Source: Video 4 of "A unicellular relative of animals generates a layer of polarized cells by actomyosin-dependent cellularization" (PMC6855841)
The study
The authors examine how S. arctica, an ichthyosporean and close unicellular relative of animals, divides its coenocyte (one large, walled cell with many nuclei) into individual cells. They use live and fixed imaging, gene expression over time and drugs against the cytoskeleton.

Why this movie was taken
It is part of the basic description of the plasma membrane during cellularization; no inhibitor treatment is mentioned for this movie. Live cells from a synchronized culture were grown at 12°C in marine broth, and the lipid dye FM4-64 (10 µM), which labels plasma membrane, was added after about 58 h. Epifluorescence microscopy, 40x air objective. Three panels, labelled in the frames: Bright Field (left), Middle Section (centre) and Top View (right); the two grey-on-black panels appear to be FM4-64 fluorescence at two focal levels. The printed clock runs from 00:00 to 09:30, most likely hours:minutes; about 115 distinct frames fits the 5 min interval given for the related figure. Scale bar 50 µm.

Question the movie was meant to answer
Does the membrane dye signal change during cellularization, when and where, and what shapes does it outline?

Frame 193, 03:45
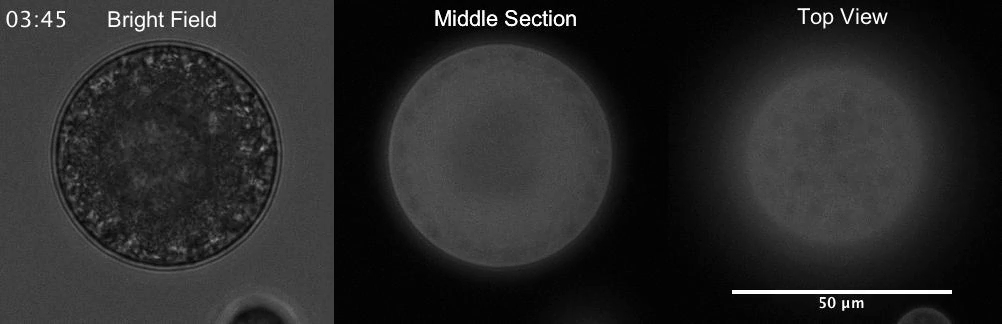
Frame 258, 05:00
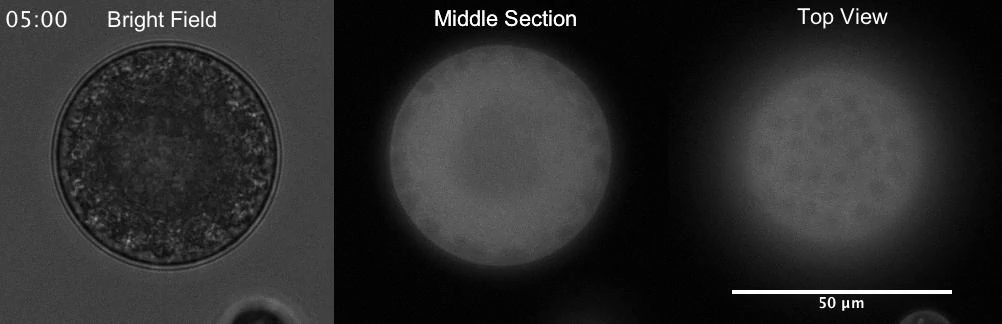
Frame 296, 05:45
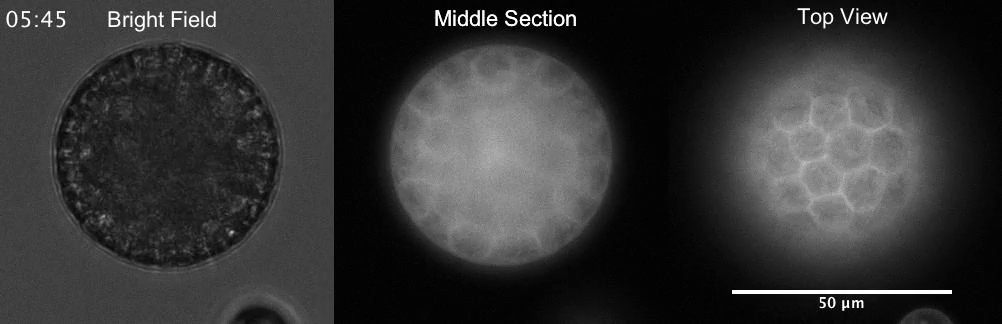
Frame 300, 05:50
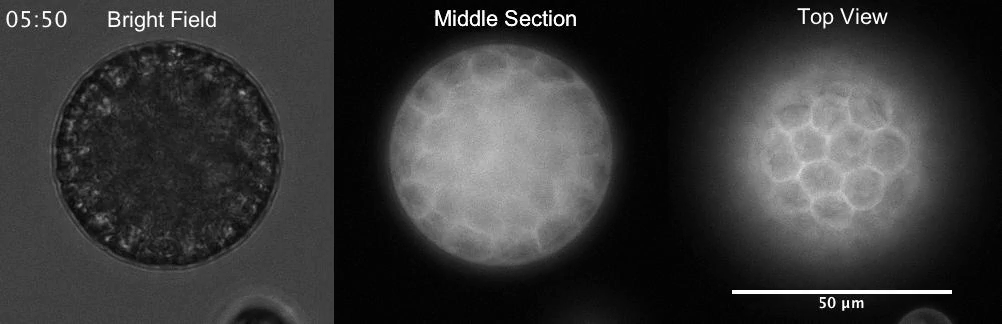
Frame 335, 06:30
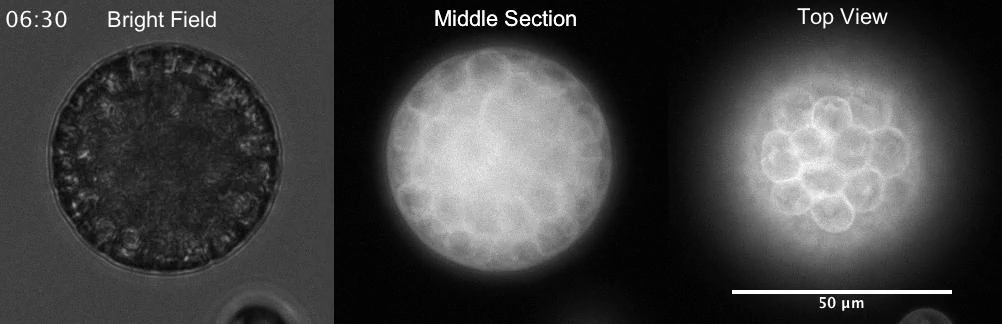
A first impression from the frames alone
Order may break down locally before the core closes. Seen: at 05:25 the polygons are crisp over much of the cap, but borders on one side look streaked or doubled, while the mid-plane still shows an open round core about 6 µm in radius (my estimate against the scale bar). By 05:40 the whole pattern is different. Inference: if the streaks are cells already detaching, the Flip starts at one place and spreads, and full closure of the inner ends cannot be its trigger. This would weaken the summary's idea that core closure releases the layer. Oblique sheets at the edge of the focal cap could look the same.

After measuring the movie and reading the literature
One cell layer came apart unevenly
In one Sphaeroforma coenocyte, a single 5-minute time point catches half of the ring of wedge-shaped cells already disordered while the other half is still lined up; a second live coenocyte did not clearly show this, and neither shows break-up before the central cavity has closed.

What could not be tested comes first. At 5 min per time point this movie cannot order core closure against detachment, and there is no z-stack to show that streaked cap borders are detached cells. The one comparable live coenocyte, Video 3, did not repeat the uneven stage.

Sphaeroforma arctica divides its large multinucleate cell by growing membranes inward, giving a ring of wedge-shaped cells round a shrinking core. The ring then abruptly becomes loose round cells, called flip. The reader saw streaked borders on one side of the cap at 05:25 with the core open, and proposed local detachment before closure.

The open core is real: radius 8.6, 7.7 and 5.5 um at 05:15, 05:20 and 05:25, then undetectable at 05:30. The streaks are visible, but other sectors or times reach similar ridge strength, and mid-plane borders are continuous all round at that minute. They are probably oblique or out-of-focus borders; this is inference.

A different sign appears at 05:30. One half of the mid-plane ring has lost radial coherence and shows rounded inner ends, while the other is lined up: 0.74 against -0.27, stable to centre shifts and three band choices, with no such split in the three earlier points. The disordered half is S-SW, not the streaked E. Against this: the split was chosen after looking; a first measure, spoke amplitude, did not separate the sides; and some windows reach 0.46-0.58 after flip.

The count is 1 of 2 untreated live FM4-64 coenocytes at 5 min. Video 3 instead shows a bright, closed centre with spokes all round. The Video 7 DMSO coenocyte has a core remnant beside a dark sector, but that sector darkens earlier and stays dark, so it is equivocal. Video 2 did not settle a side. Break-up with a clearly open core is seen in 0 of 3 live coenocytes.

The source paper prints one fixed coenocyte, Figure 2B V, placed before flip, with an open actin ring and gaps on one side. Fixation damage is possible. The text says the cavity fills first, and a 2026 study says the newly closed layer detaches after convergence. I did not open Figures 1 and 6 or their supplements before my calls ran out.

What is left as new is a measured half-and-half state in one live coenocyte. Loss of adhesion, spread and trigger are untested. Fast confocal volumes of many coenocytes across this 10 min window would decide; release of all sides together after closure would refute it.

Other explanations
1. Tilted or out-of-focus intact borders make the cap streaks (about 65%). For: outer cap, strength matched in other sectors and times. Against: E becomes the highest sector only from 05:25. Focus stability was not measured.
2. Core closes first and the layer then releases unevenly (about 50%). For: no dark core at 05:30 while half the ring is ordered; Video 3 closed with spokes intact; the paper's text. Against: Fig 2B V; glow may hide a small core.
3. Local breakdown precedes closure, the reader's idea (about 25%). For: Fig 2B V (n = 1 fixed); Video 7 frame 185. Against: 0 of 3 live coenocytes show it clearly; fixation damage; the Video 7 dark sector predates and outlasts the event.
4. Section tilt or centre error gives a false ordered side (about 15%). Against: no such split in the three earlier time points; robust to 2 px shifts.
5. Codec, repeated frames, saturation (under 5%): distinct exposures identified.
Rivals 1, 4 and 5 concern the signal and 2 and 3 the order, so they are not exclusive.

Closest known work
PMC6855841 (source; opened by passages). Same event; cavity filling then flip; Fig 2B V already prints a one-sided state. Differs: no spatial order of detachment stated in the passages read.
PMC13710129 (nearest other paper; opened by passages). Same species, live FM4-64; says furrows converge at the centre and then cells of the newly closed layer rapidly detach. This speaks against break-up before closure. Differs: Flip used as a time point, no one-sided start in the passages read; furrow asymmetry there follows centrifugation.
PMC6855799 (opened by passages): commentary, no flip order.
PMC6013282, PMC11109566: search listing only, not opened.
What is left as new: a live, measured half-and-half state in one coenocyte. Searches found nothing closer.

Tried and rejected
Cap ridge strength by sector and radius: no unique E signal at 05:25. Spoke amplitude along angle: did not separate the two sides at 05:30 (1.66-2.4% everywhere), a result against the claim; coherence was adopted after it failed. Steepest-gradient core edge: noisy. Coherence in Video 3: high after flip, no order test. Video 2 frame-change ranking: mostly not at flip. Video 7 sector brightness: asymmetry predates and outlasts the event.

